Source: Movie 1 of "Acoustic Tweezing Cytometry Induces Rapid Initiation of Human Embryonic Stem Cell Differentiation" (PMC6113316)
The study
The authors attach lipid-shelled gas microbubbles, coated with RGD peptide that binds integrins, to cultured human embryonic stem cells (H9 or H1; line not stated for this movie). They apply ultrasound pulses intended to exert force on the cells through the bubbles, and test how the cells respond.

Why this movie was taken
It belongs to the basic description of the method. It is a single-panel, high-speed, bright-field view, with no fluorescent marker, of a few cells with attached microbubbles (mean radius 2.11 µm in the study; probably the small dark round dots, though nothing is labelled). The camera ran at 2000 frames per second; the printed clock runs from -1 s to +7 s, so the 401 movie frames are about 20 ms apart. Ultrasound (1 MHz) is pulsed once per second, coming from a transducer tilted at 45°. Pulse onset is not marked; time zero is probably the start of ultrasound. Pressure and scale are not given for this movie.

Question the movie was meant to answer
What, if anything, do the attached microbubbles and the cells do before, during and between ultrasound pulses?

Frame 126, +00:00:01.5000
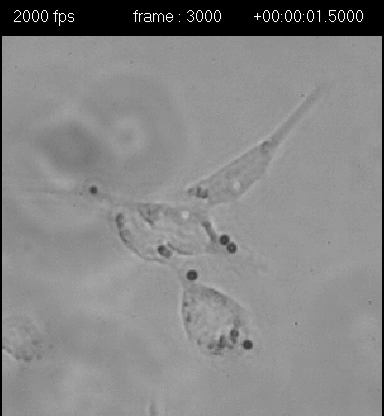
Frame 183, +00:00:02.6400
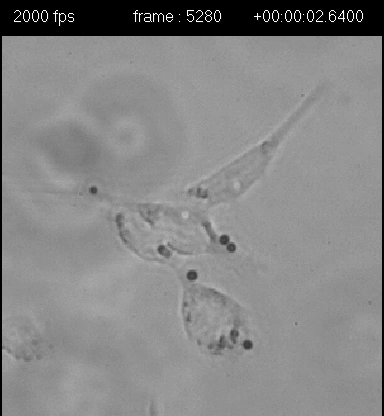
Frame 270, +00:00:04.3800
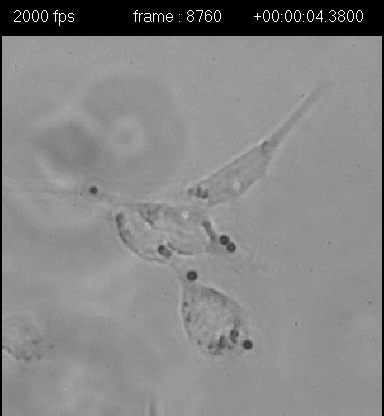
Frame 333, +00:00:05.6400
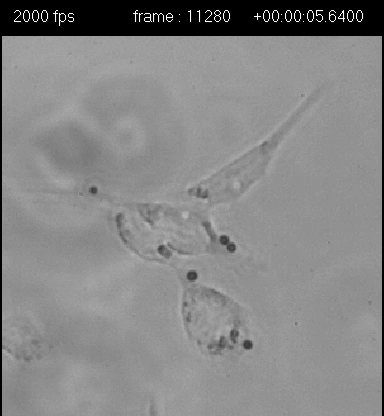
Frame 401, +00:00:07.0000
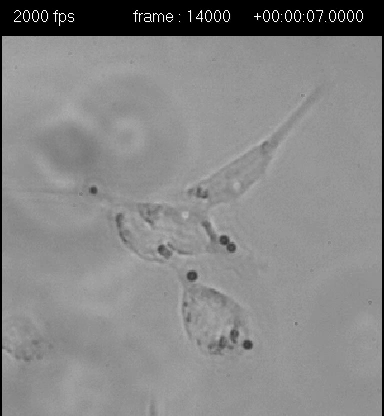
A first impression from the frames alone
The neck bubble's resting place ratchets toward the cell body, apparently faster late in the series than early. Seen: in the kymograph the bubble jumps seven times and does not return fully to its original line. My tracked values put the resting shift at about 2% of a bubble diameter after one pulse, 4% after four, 8% after six and 10% after seven. The last three pulses therefore add about as much as, or more than, the first four, while each push stays at 34-38% of a diameter. Established: residual displacement with steady per-pulse movement has been reported in pluripotent stem cells, so the creep itself is not new. A passive link that settles under repeated loads would usually add less each time. Inference: non-saturating or accelerating creep would point to bond slippage, progressive cortical yielding or active inward transport. The steps are fractions of a pixel, so the acceleration is tentative.

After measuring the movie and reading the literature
One pushed bubble creeps; speeding up stays unproven
One of five tracked bubbles on these stem cells settles a little further along after every ultrasound push, about a twelfth of its width after seven, a kind of creep the paper already reports; whether it speeds up depends on how the data are modelled.

One bubble of the five I could track here, the one at the neck of the teardrop-shaped cell, ratchets. Its resting place moves 0.87-0.97 px toward the cell body over seven ultrasound pulses, 8-9% of its diameter, about 0.3 um by the scale bar on the paper's still of the same cells. It was still in the second before the first pulse, three references average within 0.02 px, and ten masks agree. The others do not behave this way: two take one step and stop, one steps twice, one is erratic.

Whether the neck bubble speeds up is unresolved. Its steps are 0.17, 0.15, 0.05, 0.04, 0.23, 0.12 and 0.12 px. A straight line fits with no curvature, and shuffling the steps reproduces the late excess 17-20% of the time. But a creep model is improved by steps that grow (p=0.02), and models fitted to the first four pulses predict 0.57-0.62 px at the end, not the 0.875 px seen. That model hits a bound and fits worse than the tracking noise, so I do not rest on it. With pulse 5 as the only large late step, and slow compression noise, acceleration is possible but not shown.

Seen: the bubble recoils after each push, moves outward between pulses, is still relaxing when the next arrives, and the push shows no trend. Inferred: the attachment recovers incompletely. How much is slow recoil and how much lasting slip cannot be separated, and the site of any slip is untested. Inward transport by the cell is unlikely, because motion between pulses is outward.

Movie 2 is the only other test. Six isolated bubbles shifted; one ratchets clearly (also slightly faster late), one irregularly, three mainly step at the first pulse and then drift, and one only drifts. So steady ratcheting is a minority behaviour in what I counted.

The source paper reports the phenomenon itself: partial retraction and a gradual shift in resting position, about 0.6 um after seven pulses, read as more permanent adhesion or cytoskeletal change. Figure 1D plots such a trace with shrinking steps. Figure S1 was unavailable. A 2023 study with the same technique reports residuals growing with pulse number while the push above rest stays similar, and plastic terms for loaded beads are in print.

The ratchet is real and known. What could be new, a late yield of one attachment, needs the original 2000 fps data, longer intervals and many more pulses.

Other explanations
1. Progressive or late yielding, i.e. true acceleration (about 20%). For: growing-step model p=0.02; early pulses underpredict late ones; the late rate is also higher in b33. Against: quadratic term zero, permutation p about 0.17, steps 6-7 smaller than 1-2; most moving bubbles slow down. The bootstrap model fits poorly.
2. Purely recoverable viscoelasticity with overlapping recoil (about 10%). For: matches pulses 1-4, 0.17, 0.27, 0.35, 0.42 px, and permanent slip is not statistically separable. Against: predicts 0.48-0.58 px after pulse 7.
3. Active inward transport (under 5%). Against: no pre-pulse drift, outward motion between pulses.
4. Drift, focus, gain or codec artefact (under 5% for the shift; plausible for step unevenness). Against: ten masks with gain and offset fitted, still references. For: correlated compression noise and a bottom-edge jump at pulse 5; some individual features do move (mid -0.22 px, uptip +0.35 px, left +0.17 px).
5. Force changes from neighbouring bubbles, as a contributor to uneven steps (about 15%, can coexist with the others). For: the pair on the neighbouring cell changes at pulses 3 and 4; secondary forces are known here. Against: the neck push has no trend.

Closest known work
Nearest: PMC6113316 (source, opened): same residual shift, same reading; plotted example decelerates. Left as new: only the uneven, possibly faster late steps of one bubble, not established.
- PMC10590420 (opened, text only): same technique, human pluripotent cells; residual grows with additional pulses (Fig. 4G, described) while peak minus residual stays somewhat unchanged (Fig. 4H); tertiary creep noted at 50% duty. Differs: many bubbles; no acceleration across 50 ms pulses in the passages read.
- PMC6450871 (opened): residual and percent recovery of bubbles on macrophages.
- PMC11935143 (opened): loaded beads need a plastic term; bond slippage or breakage proposed.
- PMC7605868 (opened): a bubble in gel can also show a small start-to-end offset.

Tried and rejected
- Half-height edges: the bottom edge jumps about 0.8 px at pulse 5 and apparent vertical diameter rises from 10.3 to 11.2 px; not used for step sizes, though it may mean the bubble's image changed there.
- Bubble shrinkage: horizontal diameter steady at 10.63-10.72 px.
- deb2 tracking unstable, dropped.
- Movie 2 bubbles that merged, jumped or were mistracked (b4, b59, b35, b37, big86) excluded; one bright object there drifted by about 1 px and the right-hand field by 0.15 px.
- My earlier size estimate from mean bubble radius (0.35-0.4 um) replaced by the Figure 1A scale.
- My earlier claim of a roughly constant permanent slip is withdrawn: the joint fit cannot separate it from recoil.
- First tracking script returned nothing, rerun. Searches on magnetic-bead pulses found nothing closer.

